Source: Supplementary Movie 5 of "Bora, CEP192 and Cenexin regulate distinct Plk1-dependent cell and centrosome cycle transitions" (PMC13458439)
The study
The authors use human hTERT-RPE1 cells to ask how different cofactors of the kinase Plk1 affect its activity at centrosomes and in the cytoplasm/nucleoplasm, and which steps of the cell and centrosome cycles depend on each cofactor.

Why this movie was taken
It is the solvent (DMSO) control for a recording of cells treated with the Plk1 inhibitor BI2536. The cell expresses Plk1 tagged with EGFP at its own gene (green, brighter where there is more Plk1-EGFP). Cells were chosen in G2 by the presence of two separate centrosomal foci. This is a FRAP experiment on a point-scanning confocal: a 2 µm × 2 µm square around the centrosome is bleached with full laser power, then imaged at 1% power. Single panel; one image every 4 s, clock in min:s from 00:00 to 03:08. Scale bar 5 µm. The paper does not identify the other green spots or say in which frame the bleach occurs.

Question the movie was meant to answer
Does the Plk1-EGFP signal at the centrosome change after bleaching in a control cell, and if so how fast and how far?

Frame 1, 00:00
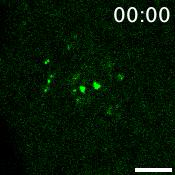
This human RPE1 cell is in G2, preparing its two centrosomes to become spindle poles, and both already hold concentrated Plk1. Each centrosome is a centriole pair in pericentriolar material. From other work, Plk1 docks there through its polo-box domain on phosphorylated scaffold proteins, is activated by Aurora A with Bora or other cofactors, and drives the matrix growth and centrosome separation needed for mitosis. A bound kinase can be held firmly or can trade places constantly with the soluble pool, and a steady image cannot tell these apart. Bleaching Plk1-EGFP at the centrosome will: signal returns only if unbleached molecules arrive and bind, so its speed reflects exchange, and its plateau the exchangeable fraction. Because this cell received only DMSO, Plk1 activity should be normal, giving the baseline for BI2536.

At 00:00 the two brightest foci, about 2 µm apart, are presumably the centrosomes, and neither looks bleached. They stand far above a dim, diffuse Plk1-EGFP pool that can supply replacements. The smaller, weaker spots scattered around them are probably kinetochores, which recruit Plk1 in G2, though nothing here marks chromosomes and other Plk1-binding structures or autofluorescent vesicles remain possible.

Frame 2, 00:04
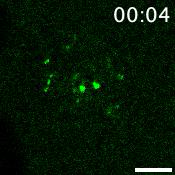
Both centrosomes keep their Plk1 over these four seconds, so this is still the pre-bleach steady state: neither focus has dimmed, and they remain about 2 µm apart. A steady level means that arrivals of Plk1 roughly balance departures, whether turnover is fast or almost nil, though the foci look close to display saturation, which could hide a modest change.

The stronger of the smaller Plk1 spots also stay in place, including the short row off to one side of the centrosomes. This makes them real structures rather than detector noise. Such stillness would fit kinetochores on chromatin in the nucleus better than freely moving vesicles, but four seconds is too short to decide. The faintest spots vary only within the noise.

If just one centrosome is bleached, its unbleached partner can serve as an internal reference, showing whether any later change is local exchange or a cell-wide shift, imaging bleaching or focus drift.

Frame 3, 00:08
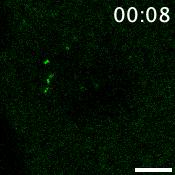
The laser has now destroyed about 90% of the EGFP fluorescence at both centrosomes, so the bleach fell between 00:04 and 00:08. Plk1 itself has presumably not left: the kinase probably remains docked but dark. The row of smaller spots to one side stays bright and in place, which argues against focus loss. The faint signal left at each centrosome could be unbleached Plk1-EGFP or the first replacements.

The bleach reaches much further than the stated 2 µm square: the diffuse Plk1 pool is nearly dark around the centrosomes, and several weak spots up to about 4.5 µm away have vanished. Stray laser light or a larger bleached area may explain the lost spots. The diffuse signal around the side row, which escaped the bleach itself, has also fallen by about a third or more, while the wider cytoplasm has lost much less. Soluble Plk1 therefore probably diffused through the beam, most of all in the compartment that holds the row, perhaps the nucleus. Early recovery may partly reflect refilling of this depleted pool before binding.

The unbleached partner I hoped for is unavailable, leaving the side spots as a rough reference.

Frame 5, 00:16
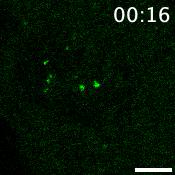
Both centrosomes are rapidly exchanging Plk1: bleached molecules are probably leaving their docking sites while fluorescent ones arrive from the soluble pool. Of the signal lost, about 40% is back by 00:12, only four seconds after the bleached image, and about 60% by 00:16, so many molecules must stay bound for only seconds. Both centrosomes recover at the same pace, in their original places and far above the surrounding pool, so Plk1 is being captured again, not merely diffusing back into the area. Some EGFP may also have recovered from a reversible dark state. The foci are still below display saturation here, so the return is visibly incomplete.

The diffuse Plk1 around them refills over the same seconds. Binding may therefore be even quicker than the recovery, with supply of unbleached molecules setting part of the pace. Meanwhile the side spots, unchanged at 00:12, drop by about a fifth to a quarter by 00:16, and the diffuse signal around them stays low. Probably they are swapping bright Plk1 for bleached Plk1 from this depleted pool, although slight focus drift could do the same. That makes them a poorer reference than I suggested.

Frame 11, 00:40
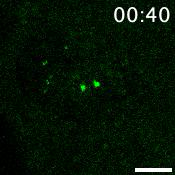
The centrosomes keep regaining fluorescent Plk1, but more slowly: from about 60% of the lost signal at 00:16 to nearly 80% by 00:40, with frame-to-frame flicker along the way. A slowing return is expected of any exchange nearing balance. A smaller fraction leaving its docking sites more slowly could add a tail, as could gradual refilling of the local soluble pool. Only a few points in each focus reach display saturation, so the level can be judged roughly. They remain about 1.9 µm apart, so no clear separation accompanies this exchange.

The side spots fade further, to about half their first brightness, while the centrosomes brighten. This fits my idea that they are taking up bleached Plk1. The large oval region that contains the row, probably the nucleus, now stands out as darker than the cytoplasm, having lost nearly half its diffuse Plk1 signal without refilling. Kinetochores trading Plk1 with a half-bleached nucleoplasm should settle near half brightness, whereas the centrosomes draw on the better-supplied cytoplasm. Imaging bleaching or local focus drift is less likely, though neither is excluded.

Several bleached sites around the centrosomes, including one beyond the stronger centrosome, are faintly visible again, so they too are recovering some Plk1.

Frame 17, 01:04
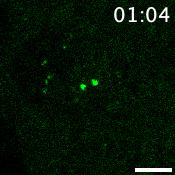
Exchange of Plk1 at the centrosomes now appears close to a new balance, with fluorescent molecules arriving about as fast as they leave. Both foci stay bright and compact, and the return levels off at roughly 85% of the signal lost. The surrounding cytoplasm is itself about 10–17% dimmer than before the bleach, so fluorescent Plk1 is simply scarcer. A fully mobile population would settle near this level, and no large immobile fraction is needed, although display clipping makes the figure approximate.

The side spots have stopped fading and now only fluctuate around half their first brightness, close to the fraction left in the dark oval region around them. Steady imaging bleaching would have kept dimming them, so exchange with a depleted nuclear pool is the better explanation, and that pool is evidently not refilled from the cytoplasm within a minute. The faint spot beyond the centrosomes is visible again in several frames, probably a bleached site regaining Plk1.

The centrosomes end about 0.2 µm closer together, mainly through movement of the stronger one. That is near the resolution limit and could be ordinary jostling on microtubules or tilt, so the pair shows no progress toward separation.

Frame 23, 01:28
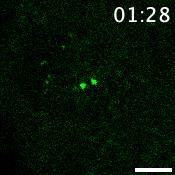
Plk1 exchange at the centrosomes is holding its new balance: both stay bright and compact for these 24 seconds, with no sustained gain. Even if most bound Plk1 was replaced in the first seconds, it must keep turning over to hold this level, so the flat signal reflects continual arrival and departure rather than an end to exchange. The stronger centrosome looks smaller at 01:28, but one frame is within the flicker and does not show Plk1 loss.

The side spots also fluctuate without a lasting trend, remaining in roughly the same arrangement. That persistence still fits kinetochores on chromatin, without proving it.

The centrosomes are now about 1.6 µm apart, slightly closer again, again mostly through the stronger one. A second small step in the same direction makes pure jitter somewhat less likely than I suggested; a loose linker between the centrosomes, microtubule forces or tilt of the pair in depth could explain it. Plk1 is abundant here, yet the pair is not separating on this timescale.

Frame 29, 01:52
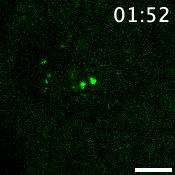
Plk1 stays at its exchange balance at both centrosomes, with no sustained gain or loss over another 24 seconds. The stronger centrosome regains its brightness from 01:32 onward, which confirms that its smaller look at 01:28 was flicker. The weaker one's patchier outline at 01:52 probably deserves the same caution.

The side spots are somewhat clearer than at 01:28 in most later frames, especially the outermost one. Imaging bleaching cannot by itself brighten them, so their level is not being steadily eroded by the light; they fluctuate around half their first brightness, as expected if they remain in exchange with the still-depleted nuclear pool. Faint spots next to the weaker centrosome also show at 01:52. They lie where spots stood before the bleach and recur through these frames, so they are probably sites slowly recovering Plk1, though each is weak in a single image.

The centrosomes and side spots shift together by about 0.1 µm, suggesting that the whole cell or stage drifted. The centrosomes are about 1.5 µm apart, a change too small to call further approach, and they are still not separating.

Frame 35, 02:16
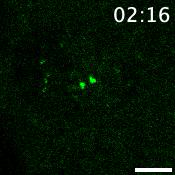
Plk1 exchange stays balanced at both centrosomes, which remain bright with no sustained gain or loss through 02:16. This prolongs the plateau at roughly 85% of the lost signal, still in keeping with the slightly depleted cytoplasmic pool.

The stronger centrosome looks more clearly two-lobed from about 02:04, and the weaker one again has a small extension, as at 01:52. Because these shapes recur, I was probably too quick to suggest treating the weaker one's patchy outline as flicker. Plk1 may be unevenly distributed within each centrosome, perhaps around a mother centriole and its procentriole or in separate matrix patches, but without a centriole marker this is a guess. A slight turn or focus change could expose the lobes without Plk1 moving.

The pair turns slightly but stays about 1.5 µm apart, so its earlier approach has not continued. The side spots persist with flicker at their reduced level. The faint sites beside the weaker centrosome are hard to pick out at 02:16 alone but recur in the same places over the interval, so slow recovery of Plk1 there remains likely.

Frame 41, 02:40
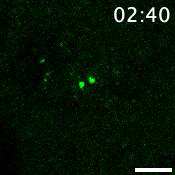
Plk1 exchange remains balanced at both centrosomes, which stay bright with no sustained gain or loss through 02:40. The plateau has now lasted far longer than the few seconds of rapid return, so any Plk1 still being replaced slowly can only be a small fraction.

The stronger centrosome keeps a small second lobe, while the weaker one loses its extension and becomes more compact. Uneven Plk1 within the stronger centrosome therefore remains plausible, but my case for it in the weaker one is less secure.

The faint spot beyond the stronger centrosome keeps returning at the same place, so it is very likely a real Plk1 site, one that has recovered only part of its signal since the bleach. By contrast, the side spot at the near end of the row fades from about 02:32 while its neighbours persist, suggesting local Plk1 loss or a slight move out of focus rather than general bleaching. The centrosomes and the remaining side spots drift together by about 0.1 µm, and the pair stays about 1.5 µm apart, still not separating.

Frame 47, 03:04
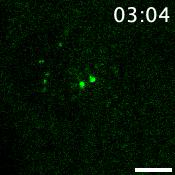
Plk1 exchange remains balanced at both centrosomes, which stay bright through 03:04 without sustained gain or loss. After nearly three minutes, this DMSO cell has shown about 60% of the lost signal returning within 8 s of the bleached image, a slower gain to roughly 85% by about a minute, then a long plateau. The half-time is near 5–6 s. Because the surrounding cytoplasm also stays about 10–17% dimmer, nearly all centrosomal Plk1 could be held by brief, repeated binding, with no clear immobile fraction. Whether Plk1's own activity sets this turnover needs the BI2536 comparison.

The side spot that faded near 02:32 is back by 02:44 and is present in most later frames, though it flickers. My suggestion of lasting Plk1 loss was therefore probably wrong; a brief shift out of focus explains it more simply, though rebinding is possible. The outermost side spot looks double at 03:04, as in several earlier frames, which could be a sister-kinetochore pair but is near the resolution limit.

The oval region around the side row is still darker than the cytoplasm, so Plk1 has hardly been restored to the presumed nucleus. The centrosomes remain about 1.5 µm apart, with no separation under way.

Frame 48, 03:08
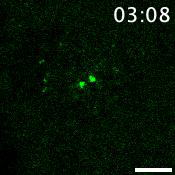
Plk1 exchange stays balanced at both centrosomes over these last four seconds: each remains bright and in place, about 1.5 µm from its partner, so the recording ends on the plateau. The stronger centrosome's second lobe now merges into a broader focus, while the weaker one turns patchy again. Changes this quick lie within the flicker, so they give no firm evidence of how Plk1 is arranged inside either centrosome.

The outermost side spot is less cleanly split than four seconds ago but still elongated, as it has been through most of the movie. A sister-kinetochore pair therefore remains possible, though its two parts are too close to resolve reliably. Spots along the row brighten and dim independently, as expected from noise or focus rather than coordinated Plk1 loading. The faint site beyond the stronger centrosome is visible once more, well below its first brightness, so partial recovery of Plk1 there remains likely.

For this control cell, then, the answer is rapid return with a half-time near 5–6 s, reaching roughly 85% of the lost signal, about what the remaining fluorescent pool allows.

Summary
In G2, centrosomes concentrate the kinase Plk1, which from other work docks on phosphorylated matrix proteins and also appears at kinetochores (PMC4462105). This cell began with two Plk1-rich centrosomes about 2 µm apart in a dim soluble pool, both steady at 00:00–00:04. The laser removed about 90% of their Plk1-EGFP signal between 00:04 and 00:08 and darkened spots up to about 4.5 µm away. About 40% of the lost centrosomal signal returned by 00:12 and 60% by 00:16. Fluorescent Plk1 was therefore probably arriving from the soluble pool and rebinding as bleached molecules left. A slower gain to about 00:40–01:00 led to a flickering plateau lasting to 03:08. The bleach also took nearly half the diffuse Plk1 signal from a large oval region, probably the nucleus, which hardly refilled in three minutes. Smaller spots inside it, probably kinetochores, fell to about half by 00:40 and then held. The centrosomes ended about 1.5 µm apart, with no separation under way.

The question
Yes: Plk1-EGFP at control centrosomes drops sharply on bleaching (00:08) and returns quickly, with a half-time near 5–6 s, to a plateau of roughly 85% of the lost signal (about 93% and 80% at the two centrosomes). The cytoplasm itself stays about 10–17% dimmer, so this is close to what full exchange would give, and no immobile fraction is evident. The figures are approximate: display clipping, strongest before the bleach, may make the plateau look too high, and 4 s sampling misses the fastest phase. The surrounding pool refilled on the same timescale, so binding could be faster than the recovery. In the study's BI2536 recording, only about 4% returns in the first 4 s and about 70% by 03:08. Fast return thus appears to need Plk1 activity, and reversible EGFP dark states are unlikely to explain it, if both cells were bleached alike. One cell per condition gives no variability.

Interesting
1. The side spots lost about half their signal with a half-time of several seconds, then stopped at nearly the same fraction as the diffuse signal around them. This suggests kinetochores rapidly trading Plk1 with a half-bleached nucleoplasm that is slow to exchange with the cytoplasm. Similar spots away from the bleach in the BI2536 recording keep about 90% of their signal, arguing against imaging bleaching. I am fairly confident of the pattern, less of the structures. A DNA and kinetochore marker, with bleaching of one kinetochore, would test this.

2. Several weak Plk1 spots near the centrosomes vanished with the bleach and returned at their old places, but only to about a quarter to a third of their brightness. They may be kinetochores drawing on the depleted nuclear pool, or sites with slower exchange. Confidence is moderate, because single images are near noise. Recording for longer, in z-stacks, would show whether they fill.

3. The centrosome pair closed gradually from about 2 to 1.4–1.5 µm, mostly between 00:40 and 02:00, and turned by about 15°, despite abundant Plk1. In other work on RPE1 cells, centrosomes less than 2 µm apart have a functional linker, and microtubules also keep them close (PMC4441491); tilt in depth could mimic approach. I am fairly sure of the projected change, but unsure of true approach. Three-dimensional tracking with a centriole marker, with and without nocodazole, would test it.

